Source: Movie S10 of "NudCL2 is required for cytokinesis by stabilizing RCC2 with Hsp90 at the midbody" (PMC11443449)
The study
The authors work on cultured mammalian cells, mainly human HEK-293, and test what the co-chaperone NudCL2, the chaperone Hsp90 and the protein RCC2 do in cell division. They use gene knockout, siRNA, inhibitors and rapid protein degradation, with live imaging and staining of fixed cells.

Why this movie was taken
It belongs to a set (Movies S9-S11) of cells transfected with control siRNA or one of two siRNAs against RCC2. From the file order this is probably a cell given the first RCC2 siRNA (siRCC2-1), most likely HEK-293; no label in the frames confirms this. It is a single grey panel of transmitted light (differential interference contrast, DIC), with no fluorescent marker visible. The methods give one image every 5 min. The printed clock is hours:min; in the matching experiment on other cells, 00:00 is the first frame with separating sister chromatids. The first frame carries no clock; the last reads 02:00. No scale bar is seen in the supplied frames.

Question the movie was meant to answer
How does a cell with reduced RCC2 go through division, and what is its outcome?

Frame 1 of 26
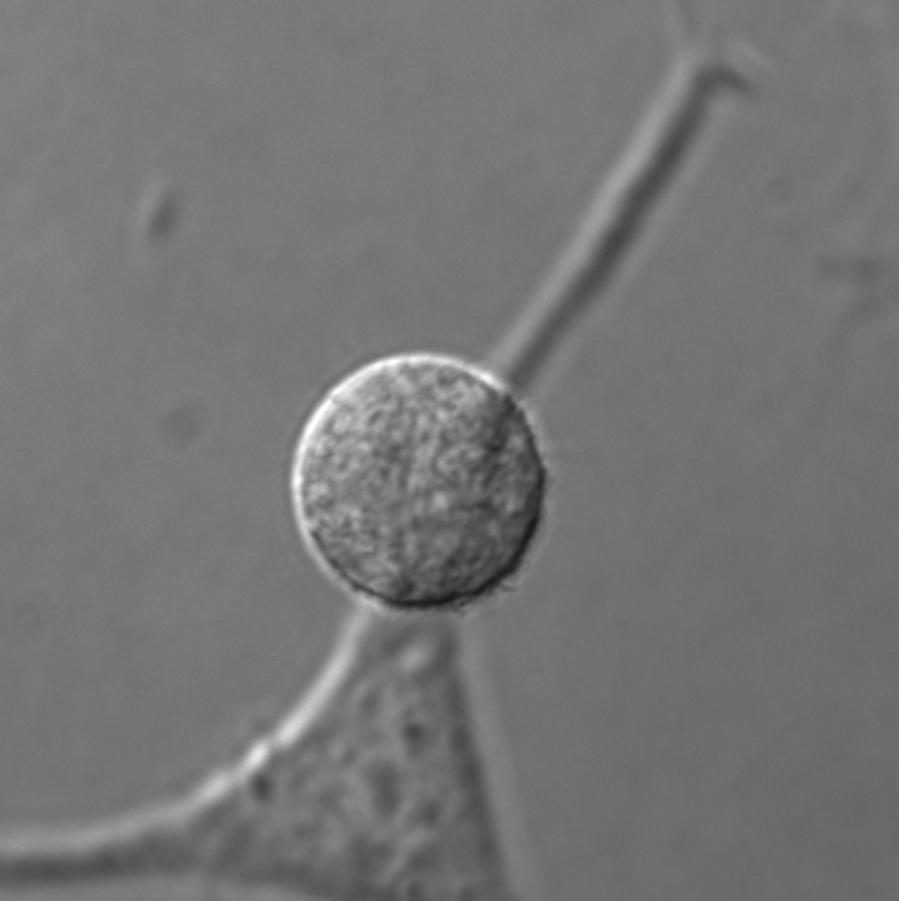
The subject is a single cultured human cell, probably HEK-293 with RCC2 depleted, that has rounded up for mitosis. On entering mitosis, an animal cell loosens its adhesions, stiffens its actomyosin cortex and raises its internal pressure, which gives the spindle room to align the chromosomes. Once the sister chromatids separate, spindle signals acting through RhoA build a contractile ring at the equator. The ring pinches the cell to a thin midbody bridge, which is cut later at abscission. In other work, RCC2 (also called TD-60) sits at centromeres and then moves to the midzone and has been linked to the chromosomal passenger complex and to Rac1 and Arf6 signalling, so its loss could disturb alignment, furrowing or the later bridge. The film tests where this cell falters, if it does.

For now the cortex is evenly tense: the cell is nearly a perfect sphere, with no elongation or furrow. Its granular cytoplasm shows no clear nuclear outline, consistent with a dissolved envelope, but without a DNA marker the chromosomes cannot be staged; metaphase or the very start of anaphase is likely. The neighbour below remains spread, as in interphase. The long process at the upper side may be the rounded cell's retained extension or belong to the neighbour.

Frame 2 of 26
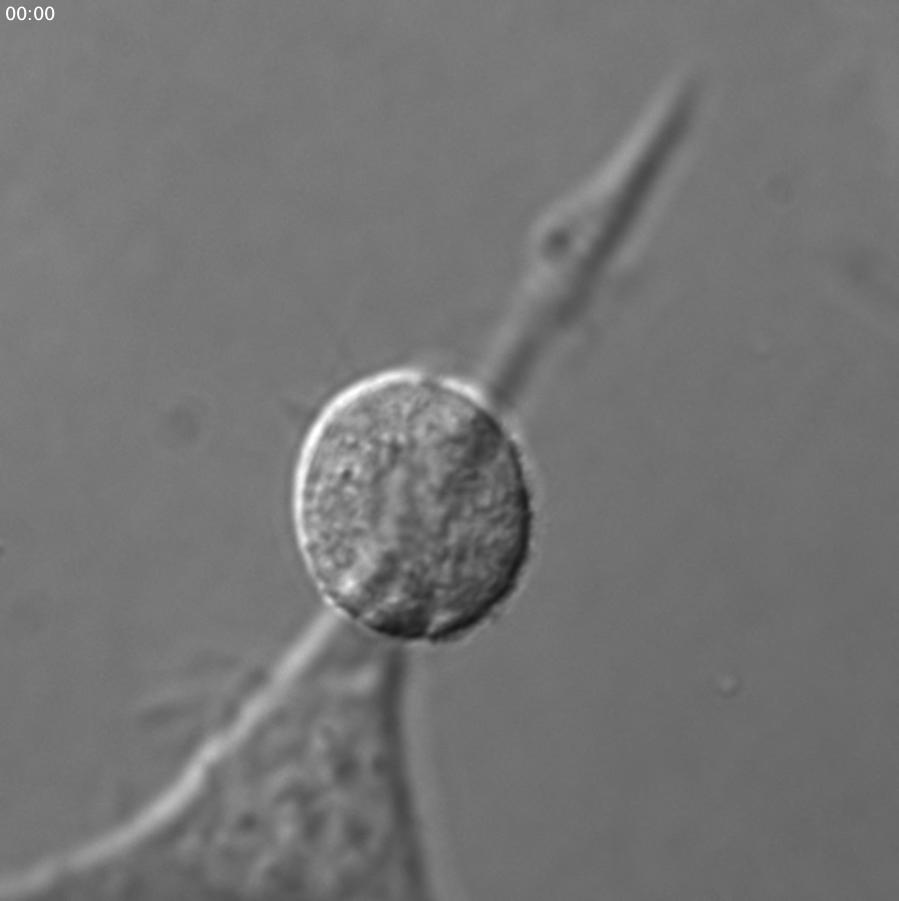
The cell is probably crossing from metaphase into anaphase: the clock now starts at 00:00, which in the matching experiment marks the first separating sister chromatids. At this step APC/C triggers the destruction of securin and cyclin B, freeing separase to cut cohesin while falling Cdk1 activity lets the midzone and RhoA signals form. The cell has lost its near-perfect sphere and become slightly oval, about 1.1 times as long as wide, and smoother, granule-poor bands now run through its middle along the long axis. Chromosome plates would be expected to lie across the axis of elongation, so the bands look more like the organelle-excluding spindle; two separated chromatid sets cannot be resolved without a DNA marker.

Shallow dips interrupt the margin at the two ends of that same axis. An equatorial furrow would be expected across the long axis, at its flanks, so these dips are more likely weak or folded cortex at the future poles, and no furrow is evident yet. The upper process now carries a swelling, and the neighbour has shifted its edges, so the attachments are still being remodelled. No RCC2-related defect is evident yet.

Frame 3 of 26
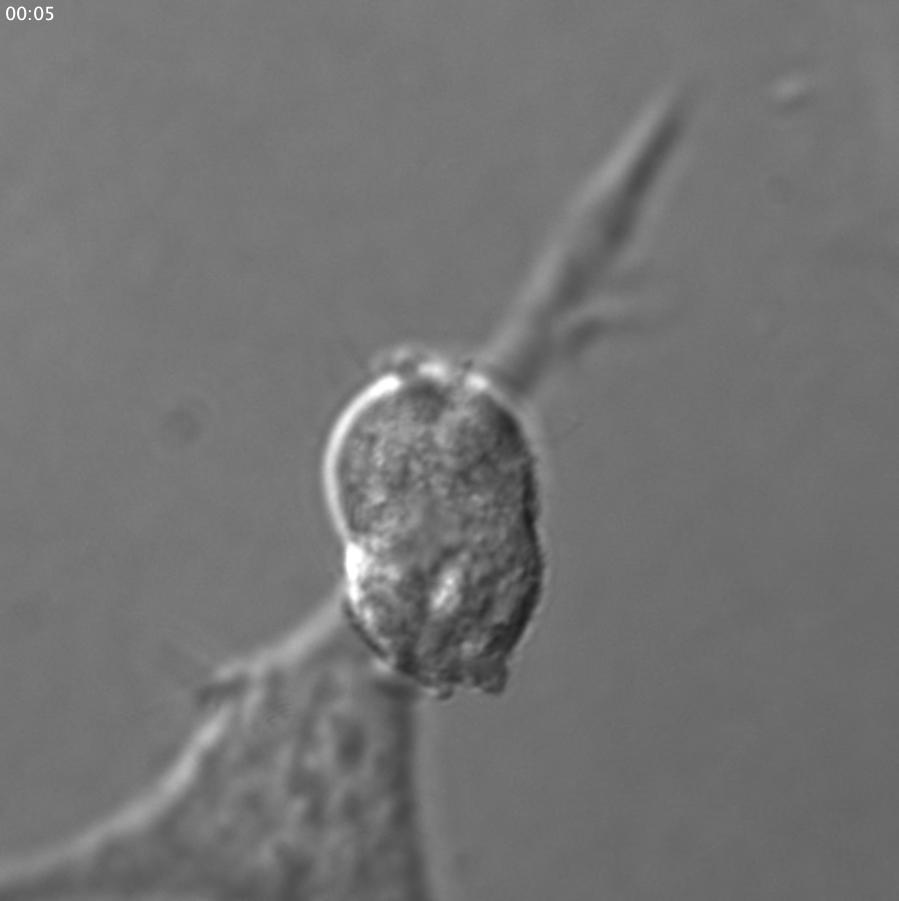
The cell has begun cytokinesis within five minutes of the clock's zero: anaphase elongation has stretched it to about 1.5 times as long as wide, and its equatorial cortex is starting to constrict. The flank facing away from the upper process now carries a clear cleft about midway along the cell, while the opposite flank is only slightly indented, so the ring is ingressing unevenly. One-sided furrowing is common in attached cells and is not in itself a sign of RCC2 loss. Midzone signals acting through Ect2 and RhoA probably drive the contraction, so early furrow initiation appears possible here.

Small blebs have appeared at both ends, most clearly beside the neighbour. They confirm these ends as the poles. Polar blebs probably vent pressure as the equator contracts, where the cortex is weaker or pulls from its membrane. The chromatids remain unresolved.

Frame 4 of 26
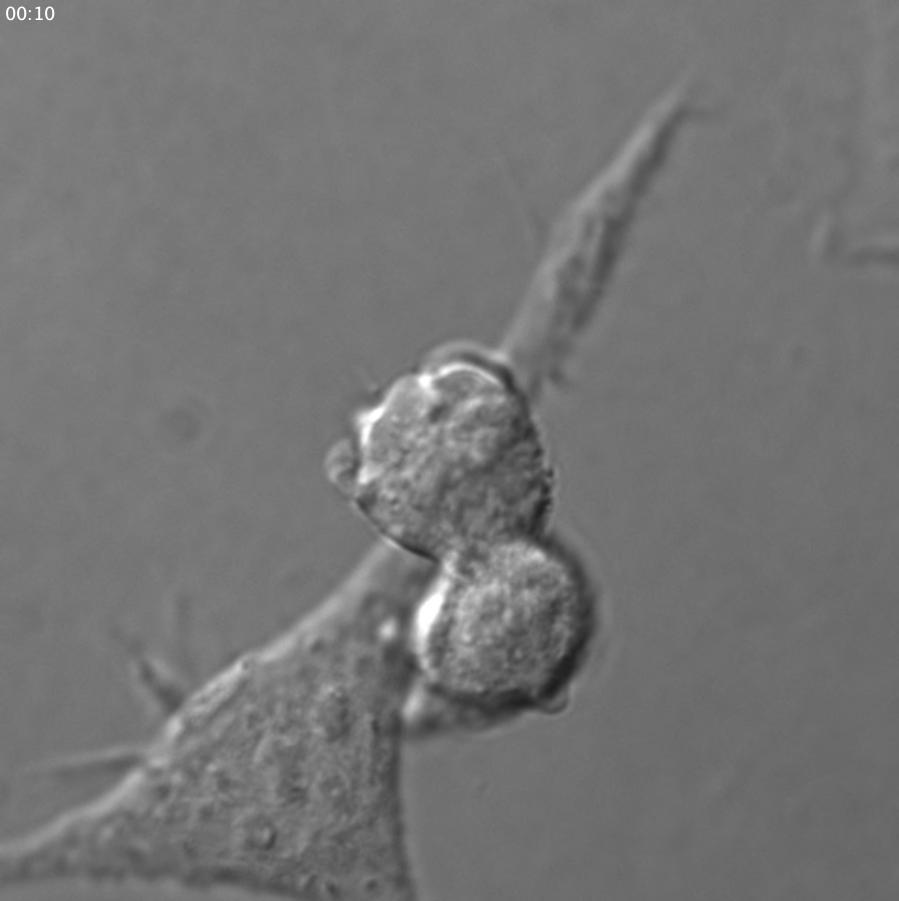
The contractile ring has closed in quickly from both flanks, turning the slightly cleft oval into two rounded lobes joined by a waist roughly half a lobe wide. The previously lagging flank has caught up, so the uneven start was transient. Myosin II pulling on equatorial actin under RhoA control probably drives this. With RCC2 presumably reduced, the cell can still position a furrow and drive it inward, although the lobes may overlap at the waist and hide its true width.

Constriction squeezes cytoplasm toward the poles, and the larger lobe, beside the upper process, answers with several broad blebs, including one on its outer flank. The smaller lobe is smooth apart from a small bleb at its far end. Polar blebbing is common in normal cytokinesis, and the size difference could partly reflect tilt or transient flow, so neither shows a defect. The smaller lobe has swung away from the neighbour, reorienting the division axis. Whether the chromatids have cleared the waist cannot be seen.

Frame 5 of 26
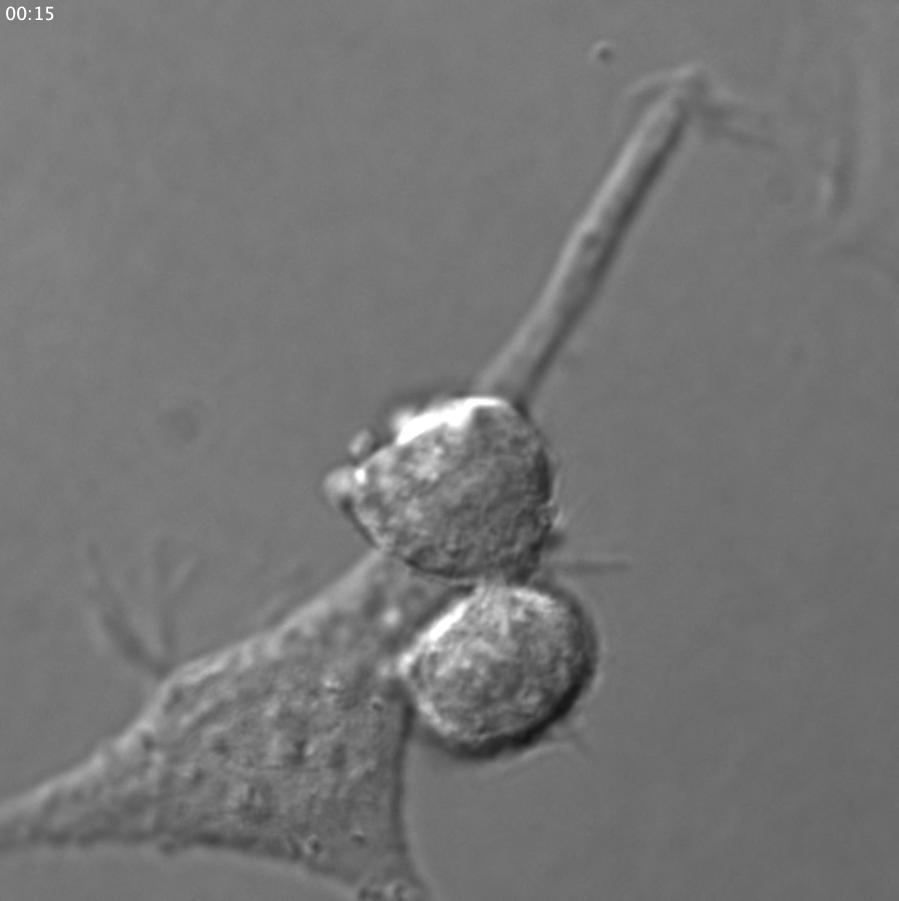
The contractile ring has nearly finished ingressing: the waist has shrunk from about half a lobe wide to about a quarter, leaving a short neck between the future daughters. Fine streaks run from this neck into the smaller lobe. They are probably midzone microtubules being gathered by the furrow into the bundle that becomes the midbody, though folded cortex could look similar. With RCC2 presumably reduced, ingression has kept going without regressing, so any fault would have to lie in the chromosomes, unseen here, or in the later bridge.

The broad polar blebs of the larger lobe have shrunk to a small cluster on its outer flank, and the smaller lobe has lost its end bleb. Their cortex has probably rebuilt actin and pulled the membrane back. The lobes are now closer in size, supporting tilt or transient flow as the earlier cause. Thin fibres at their margins suggest retained substrate attachments, while the upper process has narrowed into a rod.

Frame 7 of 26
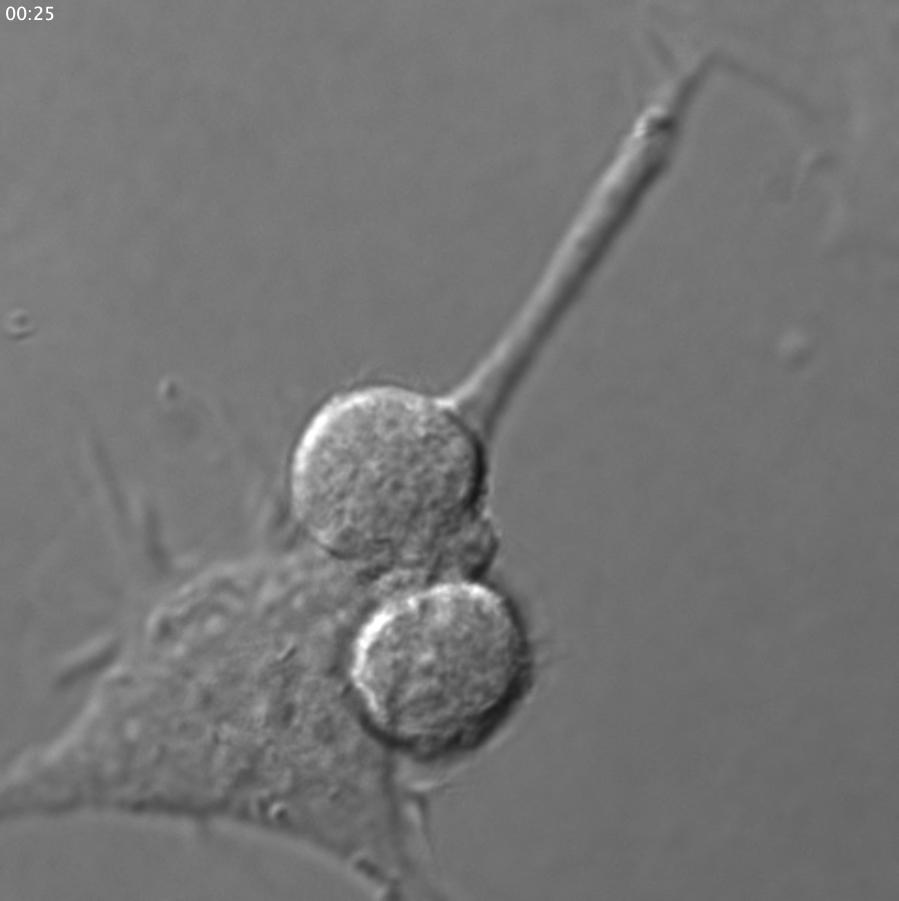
The ring has closed further, and the two future daughters have each settled under an even cortical tension. At 00:20 the neck was at its narrowest yet, a small contact beside a deep, dark cleft on the open flank, so the ring had nearly or fully ingressed. Five minutes later it can no longer be followed, but both daughters keep separate round outlines and ingression has not obviously regressed. The upper daughter went from a cluster of blebs to a single bleb and then to a smooth sphere, so its cortex has probably regained a continuous actomyosin layer and polar pressure has eased. The lower one has also become rounder.

A lumpy, granular fold, attached to the upper daughter and broadest on the flank away from the neighbour, now fills the junction and hides the streaks I took for midzone microtubules. The upper daughter's cytoplasm was already drawn out toward the neck on that side at 00:20. The fold could be a first soft protrusion beside the bridge, cytoplasm caught in a widening neck, or partly the neighbour's edge. Only the second would hint at a failing ring, and this view cannot decide.

Both daughters have shifted onto the neighbour. The rod moved with the upper daughter and flares into its shoulder, supporting a retained extension; its tip curled, then thinned to a thread, suggesting partial detachment.

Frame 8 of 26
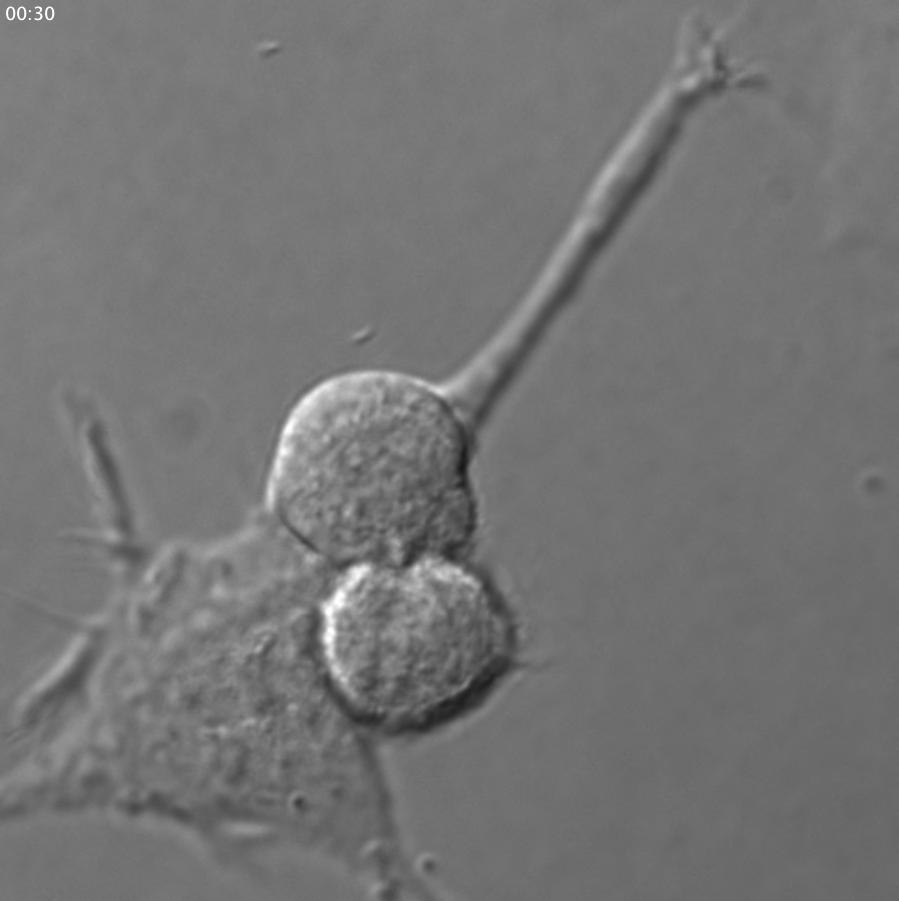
The two daughters have been drawn together, and the upper one's cortex is starting to leave the spherical mitotic state. The gap between them has closed, and the granular fold has flattened into a shallow bulge on the upper daughter's flank. It was therefore probably that daughter's own cytoplasm, not the neighbour's edge. A short, still-connected neck pulling the cells together, or simple crowding, could explain the contact.

The lower daughter's rim now dips at a small notch facing its sister, where granular material seems to cross. This may be where the bridge inserts, but DIC cannot show whether it is a narrow midbody or a wider opening. Deep clefts persist on both flanks, so there is no clear regression.

The upper daughter has flattened against the neighbour, an early sign of respreading. The lower is still round apart from one corner at a thin fibre, which looks like a local tug from an attached retraction fibre and does not show that it has begun to spread. The rod's tip has changed from a thread to several short branches, suggesting renewed actin protrusion or frayed retraction fibres.

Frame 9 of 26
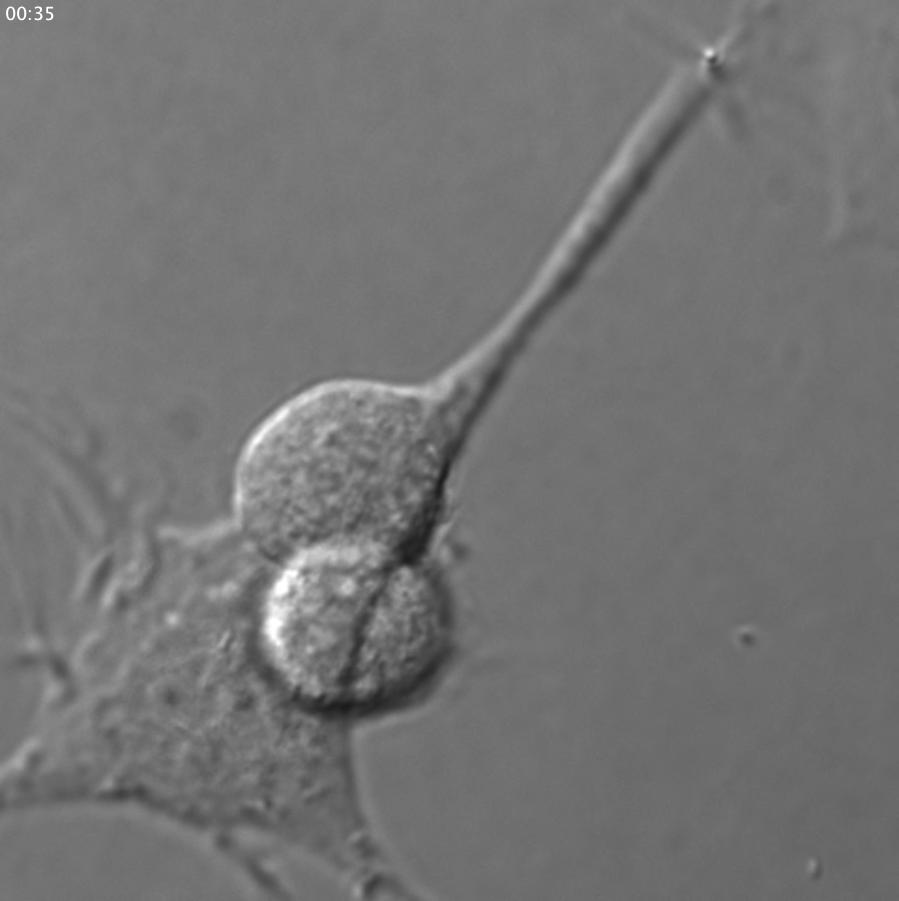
The upper daughter is beginning to respread along its retained extension, while its sister stays round. Its cortex no longer holds a dome: the shoulder now tapers smoothly into the rod, whose base has widened, and the bulge on its flank has been drawn into a straight edge. Falling mitotic cortical tension, with the rod's attachment as a guide, probably lets cytoplasm move into it. The rod's branched tip has collapsed to a compact knob among fine fibres, so the tip itself is not clearly advancing.

The lower daughter has moved further onto the neighbour, and a sharp line now crosses it. The line meets the neighbour's free margin below and runs up toward the upper daughter's dark flank, so it is most likely that margin passing over or under the daughter; a fold in its own cortex is less likely, and a second furrow is unsupported.

The notch is gone and overlap hides the bridge, so neither abscission nor regression can be judged. The lower daughter has also lost the corner at its thin fibre, so the tug there was brief.

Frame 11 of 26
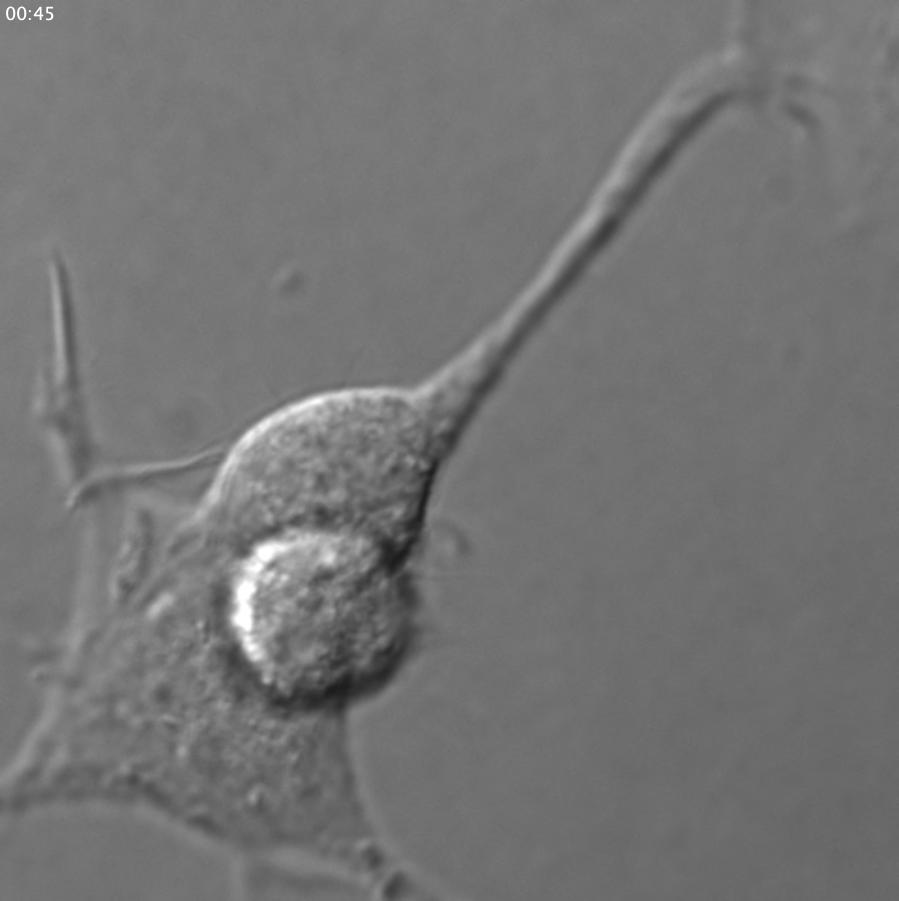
The upper daughter is respreading at both ends, while its sister still holds the rounded, high-tension shape. Its free dome has lowered and now slopes smoothly onto the neighbour, where an abrupt corner stood before. At the other end, the rod's tip has lost its knob and opened into a bent, broader end with fine branches, which it kept over two time points. Renewed adhesion and Rac-driven actin assembly probably lie behind this. RCC2 restrains Rac1 in migrating fibroblasts by shielding it from its activators (PMC4179493), so its loss would not be expected to block such protrusion. A thin new fibre links this daughter's flank to the neighbour's reshaped, spiked edge; either cell could have made it.

The lower daughter has slid further onto the neighbour and stays compact. The line across it persisted for one more image, then vanished without leaving a cleft, which further weakens a second furrow and fits a neighbour's margin no longer resolved through it. The deep cleft between the sisters remains, so regression is not apparent, but the bridge is still hidden and abscission cannot be judged.

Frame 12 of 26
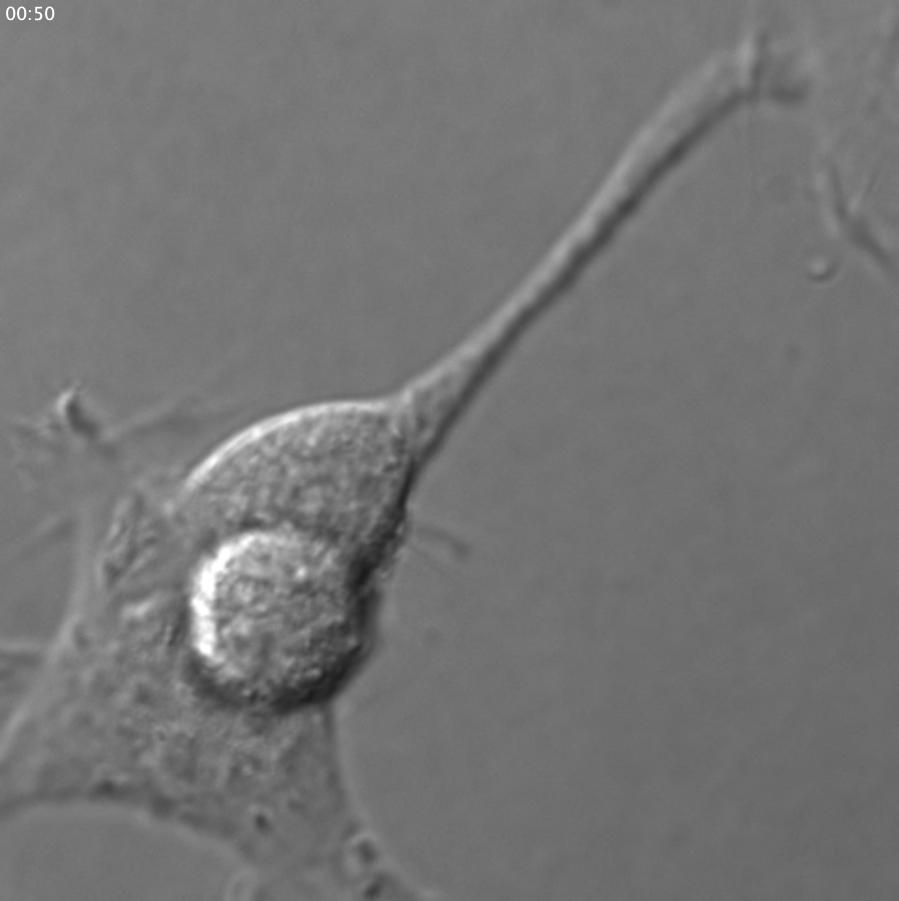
The upper daughter keeps respreading while its sister is still round, so the two are leaving mitotic rounding at different rates. The upper daughter's free surface has flattened further into a long, low arc that tapers onto the neighbour, and its flank beside the cleft has gained a ragged, granular fringe with a few fine fibres. Actin-driven protrusion and new adhesion there are likely, though the fringe could also be membrane from the hidden bridge region. The extension's tip remains broad and forked, which suggests it is still anchored.

The lower daughter has been carried further over the neighbour but keeps a compact, steep rim, perhaps because sitting on another cell gives it less substrate to grip. The cleft narrows but persists, without evidence of the sisters fusing, and abscission remains unseen.

The neighbour's tall spike has collapsed to a knob, and the fibre linking it to the upper daughter is no longer distinct. Their loss together suggests the fibre was tied to the neighbour's remodelling edge, but its owner remains uncertain.

